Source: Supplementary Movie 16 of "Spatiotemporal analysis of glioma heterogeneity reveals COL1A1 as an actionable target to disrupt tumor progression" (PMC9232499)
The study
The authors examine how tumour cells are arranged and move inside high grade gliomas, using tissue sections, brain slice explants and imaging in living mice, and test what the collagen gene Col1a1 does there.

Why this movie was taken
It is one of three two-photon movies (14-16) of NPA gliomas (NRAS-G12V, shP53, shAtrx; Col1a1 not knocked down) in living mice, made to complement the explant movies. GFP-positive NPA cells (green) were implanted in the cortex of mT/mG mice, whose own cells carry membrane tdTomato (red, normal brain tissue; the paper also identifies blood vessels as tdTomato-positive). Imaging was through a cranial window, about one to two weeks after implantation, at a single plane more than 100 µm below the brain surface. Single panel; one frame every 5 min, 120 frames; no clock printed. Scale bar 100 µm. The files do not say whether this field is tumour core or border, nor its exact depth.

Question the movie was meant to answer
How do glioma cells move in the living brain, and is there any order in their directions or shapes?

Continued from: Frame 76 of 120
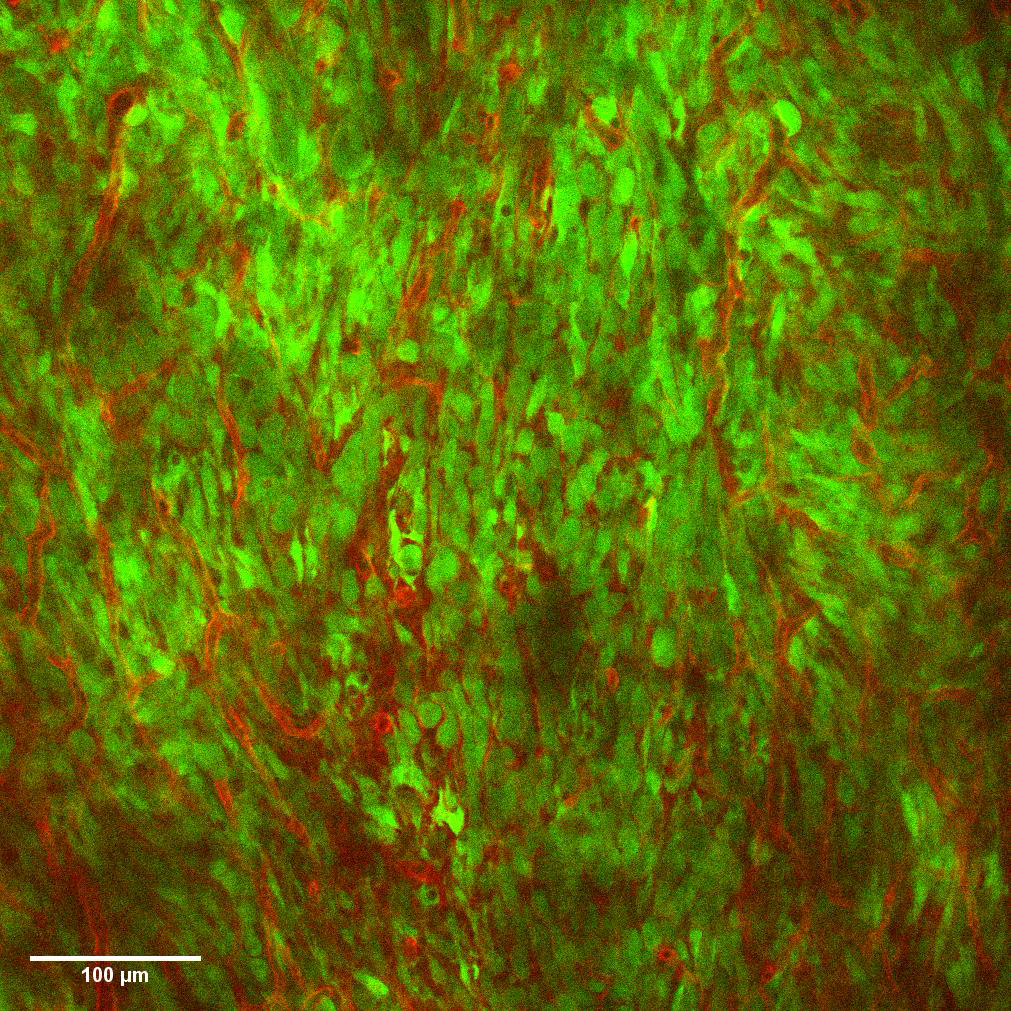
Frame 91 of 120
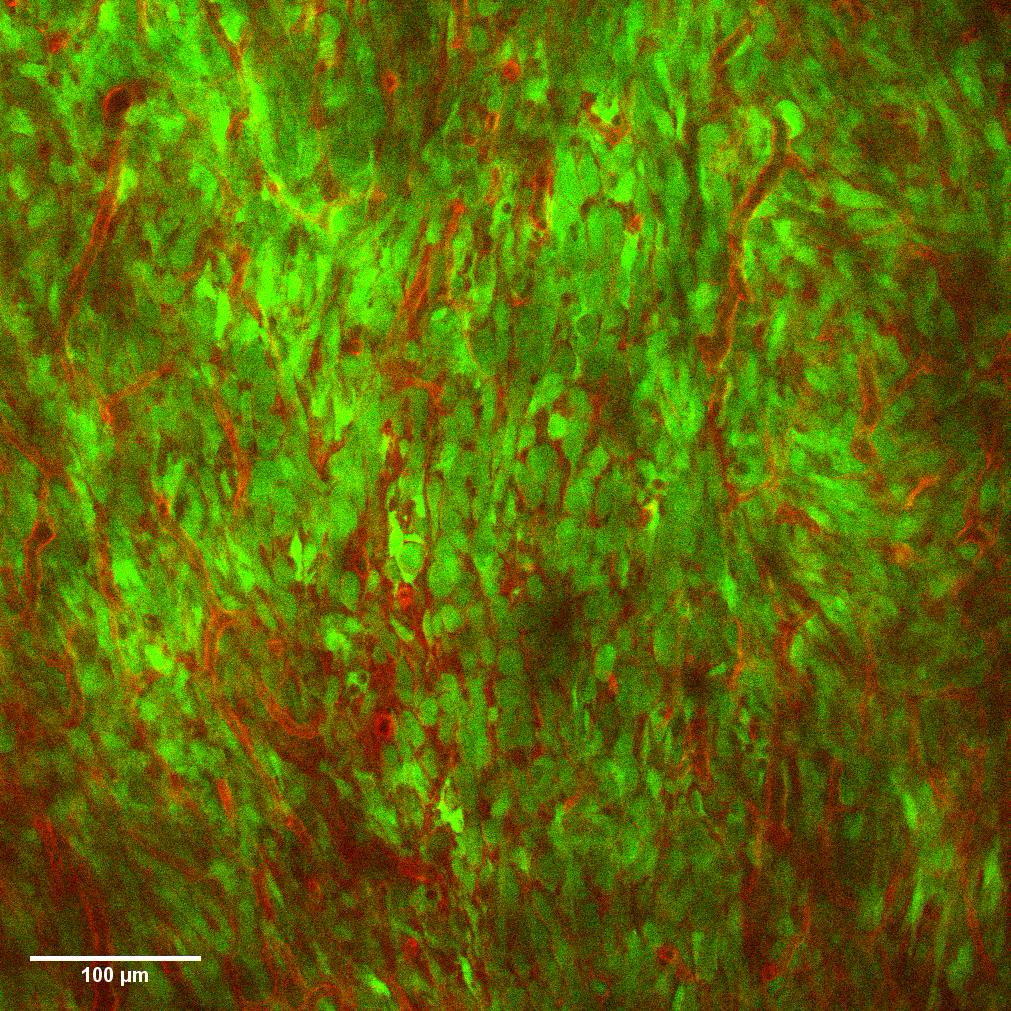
The glioma keeps remodelling at single-cell scale within stable regional order: central spindles and the oblique fan hold their axes, the vessel-capping cell stays anchored, and no shared heading emerges over these 75 minutes.

Rounding is easy to follow. In the central tract, a slightly angular GFP-positive cell brightens and becomes round within about 30 minutes and stays so without visibly dividing. It occupies the place of the bright round cell seen hours earlier, so it may be the same cell moving in and out of a rounded state, or in and out of the plane. The round cell beside the T-shaped junction instead dims over 15 to 20 minutes to a faint round outline at the same spot, with no recognisable daughters. Loss of signal in place fits a cell slipping out of focus better than one migrating away.

The left wall of the ring thickens, but its core stays open, about 7 to 8 µm across, so steady closure is not supported. Farther down, the crescent's holes fade, while the small hollow cell below the tdTomato-rich strip keeps its dark hole, so any vacuolation is local. Some of this may be depth drift, since the lumen of the vessel below the capping cell has opened.

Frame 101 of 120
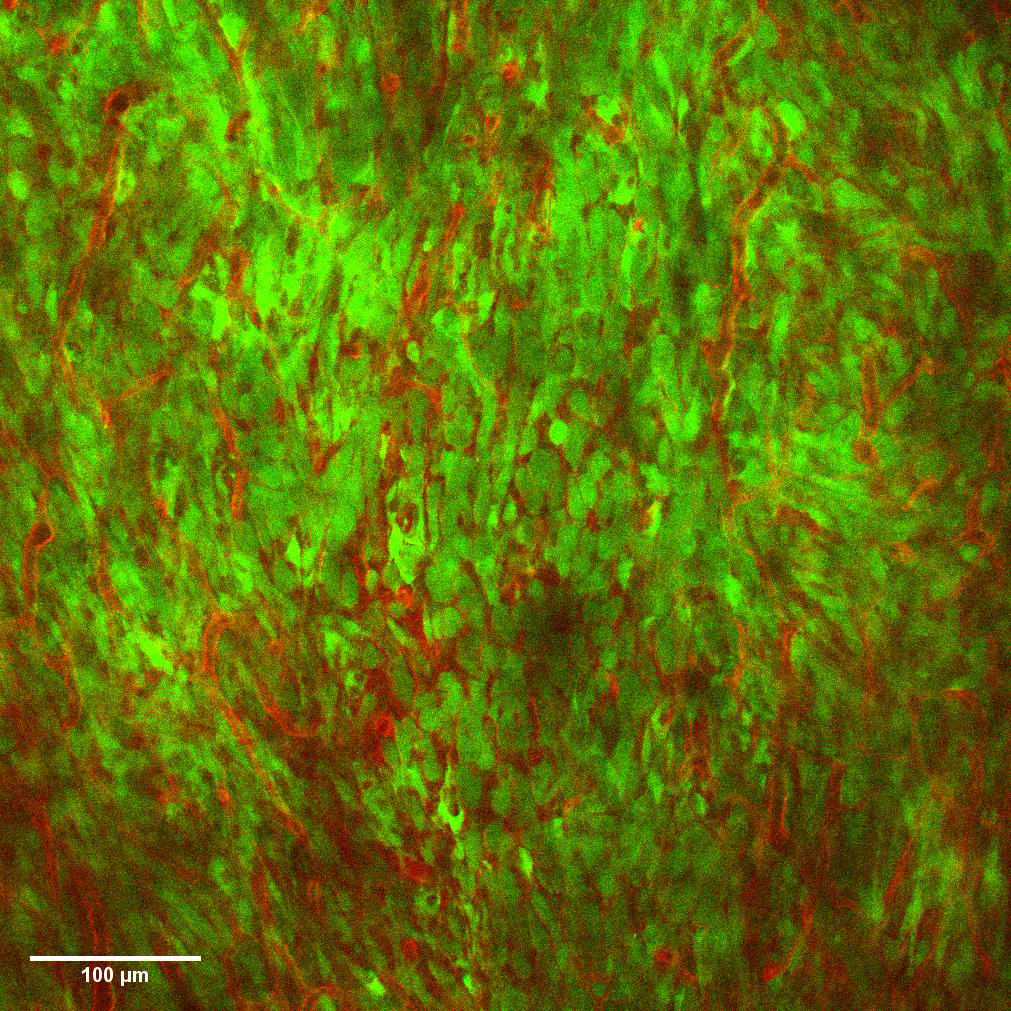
The glioma again changes cell by cell inside a stable framework: the central spindles and oblique fan keep their axes, the vessel-capping cell stays anchored, and no stream forms over these 50 minutes. The clearest candidate for movement is just above the centre, where a faint strand beside a dark, rounded profile becomes a thicker, curved GFP-positive process within about 25 minutes and persists. A tumour cell may be squeezing along its neighbours, but it could also be tilting into the plane.

Beside the T-shaped vessel junction, a small oval GFP-positive profile, just under 10 µm wide, brightens exactly where the round cell had faded to an outline. It is probably that cell, or part of it, returning to the plane, so its earlier loss need not mean death or migration. The bright round cell in the central tract keeps its outline, about 12 µm across, and does not visibly divide.

The ring keeps its bright shell and its partly tdTomato-positive core at nearly the same width, so the enclosure is neither closing nor opening. Several vessel lumens change, making depth drift a real alternative for the profiles that brighten.

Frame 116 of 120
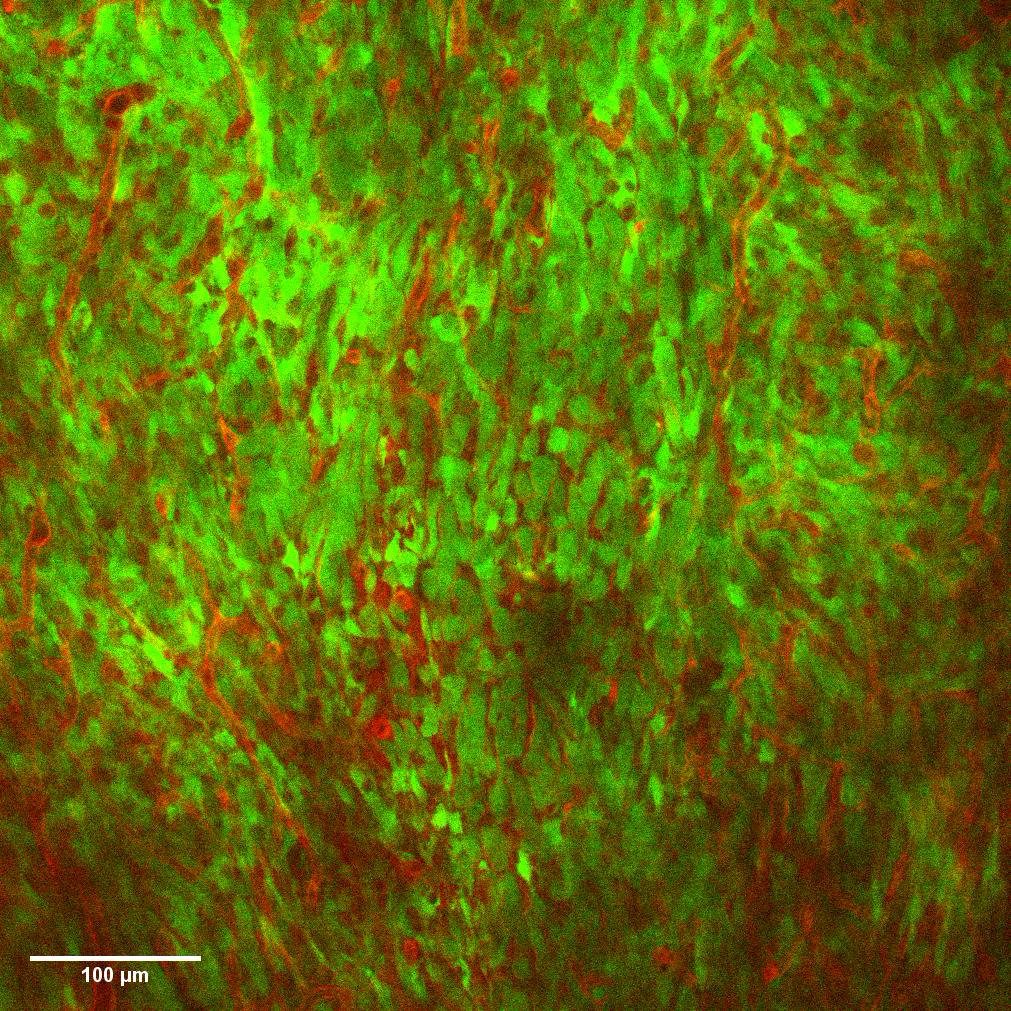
The glioma holds its regional axes over these 75 minutes, but the dense GFP-positive mass beside the upper-left vessels becomes perforated. Rounded dark gaps, mostly 6 to 10 µm wide, emerge gradually between and within its bright cells and are crisp by the end. Similar gaps appear, more sparsely, on the other side of the field, so the change is not confined to one mass. The gaps hold about as much tdTomato signal as their surroundings, so brightly labelled host cells do not fill them; fluid spaces, vacuoles or GFP-negative tumour cells remain possible. Neighbouring vessels also change section, and the looped vessel lower down largely loses its return limb, so a slightly different depth could reveal gaps already there.

In the central tract, the bright cell that has been round for nearly three hours stays compact, with no visible daughters. A normal mitosis would be over by now, so a resting rounded shape or a spindle seen end-on is more likely. The ring breaks into irregular bright pieces around tdTomato-positive material, so it was probably not a stable enclosure.

The curved process above the centre persists without advancing, making sustained squeezing less likely. The vessel-capping cell stays anchored, though more angular, and again no stream forms.

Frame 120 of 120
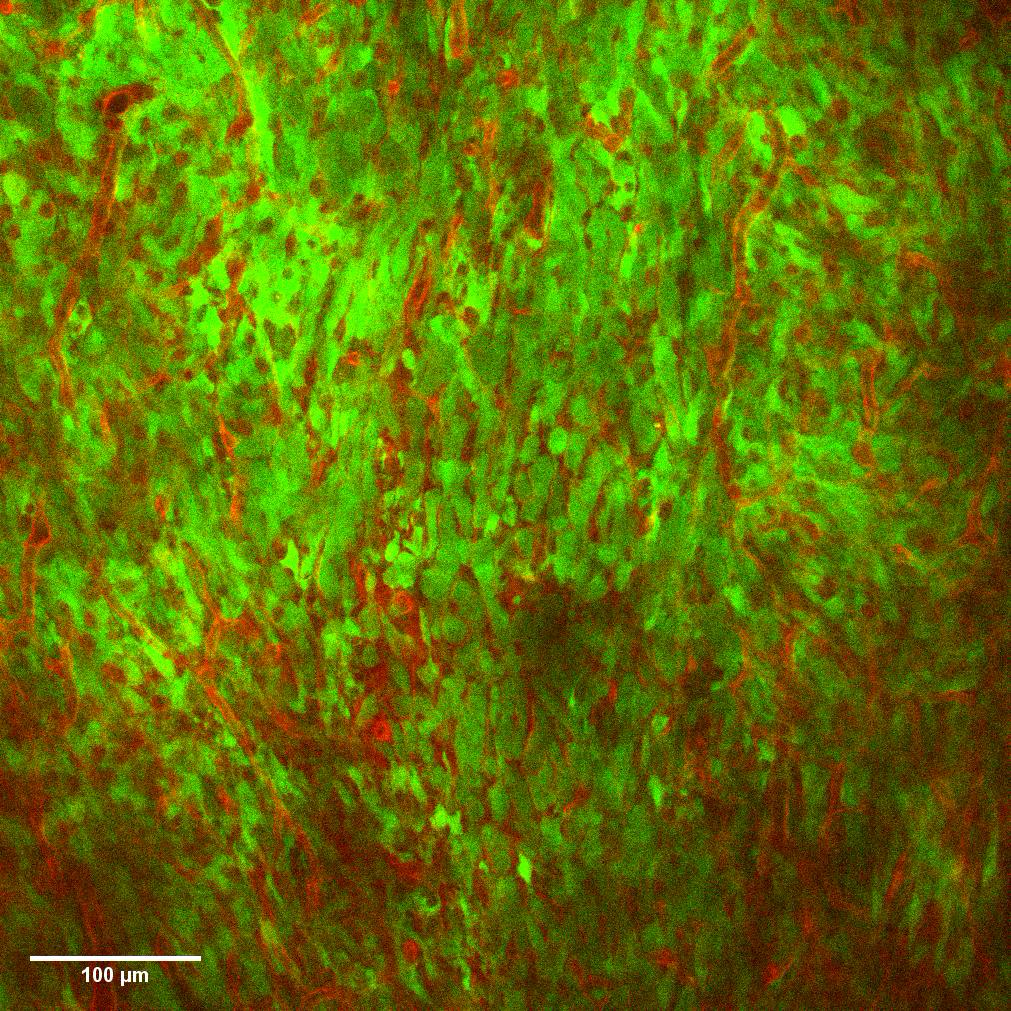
The glioma ends the movie as it began: a tissue with regional order, whose cells remodel locally without streaming. Over these last 20 minutes the central spindles and oblique fan keep their axes, although the fan is less sharply ordered.

The bright cell in the central tract is still compact and undivided. The perforated mass beside the upper-left vessels keeps its rounded gaps and they increase slightly across the field, so they are not a momentary artefact. Fragments of the former ring now look like rounded cells. Small hollow GFP-positive profiles are also visible elsewhere, which fits vacuolation or cells wrapped around unlabelled neighbours, but vessel sections change too, so drift remains possible.

Across almost ten hours, alignment outlasts any detectable travel. Glioma cells and host vessels creep together by about 6 µm, up to about 14 µm in the centre, and tumour neighbourhoods stay within about 3 µm of the vessels beside them. The bright round cell's own slow shift of about 12 µm is within this shared creep. The tumour is therefore deforming with its host tissue rather than flowing through it. Crowding, adhesion or matrix could hold the cells so, although a few weakly labelled cells may still slip past their neighbours.

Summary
NRAS-G12V-driven, GFP-positive NPA glioma cells pack most of this plane between tdTomato-positive host vessels. Adhesion, crowding and matrix, probably including the tumour's own collagen, could hold such cells along shared axes. From the start, central spindles lie roughly parallel to several vessels, while a fan beside an oblique vessel is tilted by about 35 degrees. Both domains survive to the end, at 9 h 55 min, and a vessel-capping cell stays anchored throughout.

Within that framework, cells change shape and packing. In the right-hand tract a slit swells into a rounded gap about 20 µm wide from about 1 h 15 min, breaks up by about 2.5 h, and is a slit again by about 3 h; a second, smaller gap closes by about 3 h 15 min. A bright central group encloses a partly tdTomato-positive core and a rounded body from the early frames; a dark rim separates body from shell by about 5 h, and the structure breaks up by about 9.5 h. From about 8.5 h, the dense mass by the upper-left vessels becomes perforated, with sparser gaps elsewhere. Vessel sections change repeatedly, so depth drift contributes to some of this.

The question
The movie answers this for one field. Order in shape and axis is clear: frames 1, 34, 75 and 91 show elongated cells sharing a central axis beside the tilted fan, with rounder cells mixed in. The two axes change by only a few degrees over the movie, though cell order is less sharp by frame 120.

Movement is very limited. Tumour and vessels creep together by about 6 µm, and up to about 14 µm, over nearly ten hours, and tumour neighbourhoods stay within about 3 µm of adjacent vessels. At single-cell scale, GFP-positive structures shift by 1 to 2 µm per hour, no more than the host structures. The same measurement gives about 7 µm per hour in the companion Movie 15 and 2 to 4 in Movie 14, though those include some host-tissue motion. Another intravital glioma study counted cells as motile above 2 µm per hour (PMC8748899). So this field shows alignment with no measurable stream, in one direction or in opposite ones; rare or faint cells could still have been missed. Aligned gliomas elsewhere are described with back-and-forth motion along the axis (PMC12247727), which was not detectable here. The role of Col1a1 cannot be judged from this movie alone.

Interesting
1. The dense mass by the upper-left vessels gains rounded GFP-poor gaps, mostly 6 to 10 µm wide (frames 101 to 120), and dark spots across the field rise by about a third. No comparable rise occurs in Movies 14, 15 or 17. The gaps carry no extra tdTomato, which argues against brightly labelled host cells and favours fluid spaces, vacuoles or GFP-negative tumour cells. I have good confidence in the gaps, low in the cause; tissue stress late in imaging or a depth change is possible. Z-stacks, a fluid-space dye and a perfusion check would test it.

2. This tumour looks jammed: order persists while cells barely move relative to vessels, unlike the companion fields. Density, matrix, depth or poor local perfusion could explain it. I have moderate confidence in the immobility, low in the reason. Volumetric tracking with collagen imaging and a blood-flow marker would test it.

3. The ring around tdTomato-positive material (early frames to about frame 108) could be engulfment, wrapping around a small vessel, or a dying cell. I have low confidence in any one. Z-stacks with vessel dye, lysosome and death reporters would separate them.

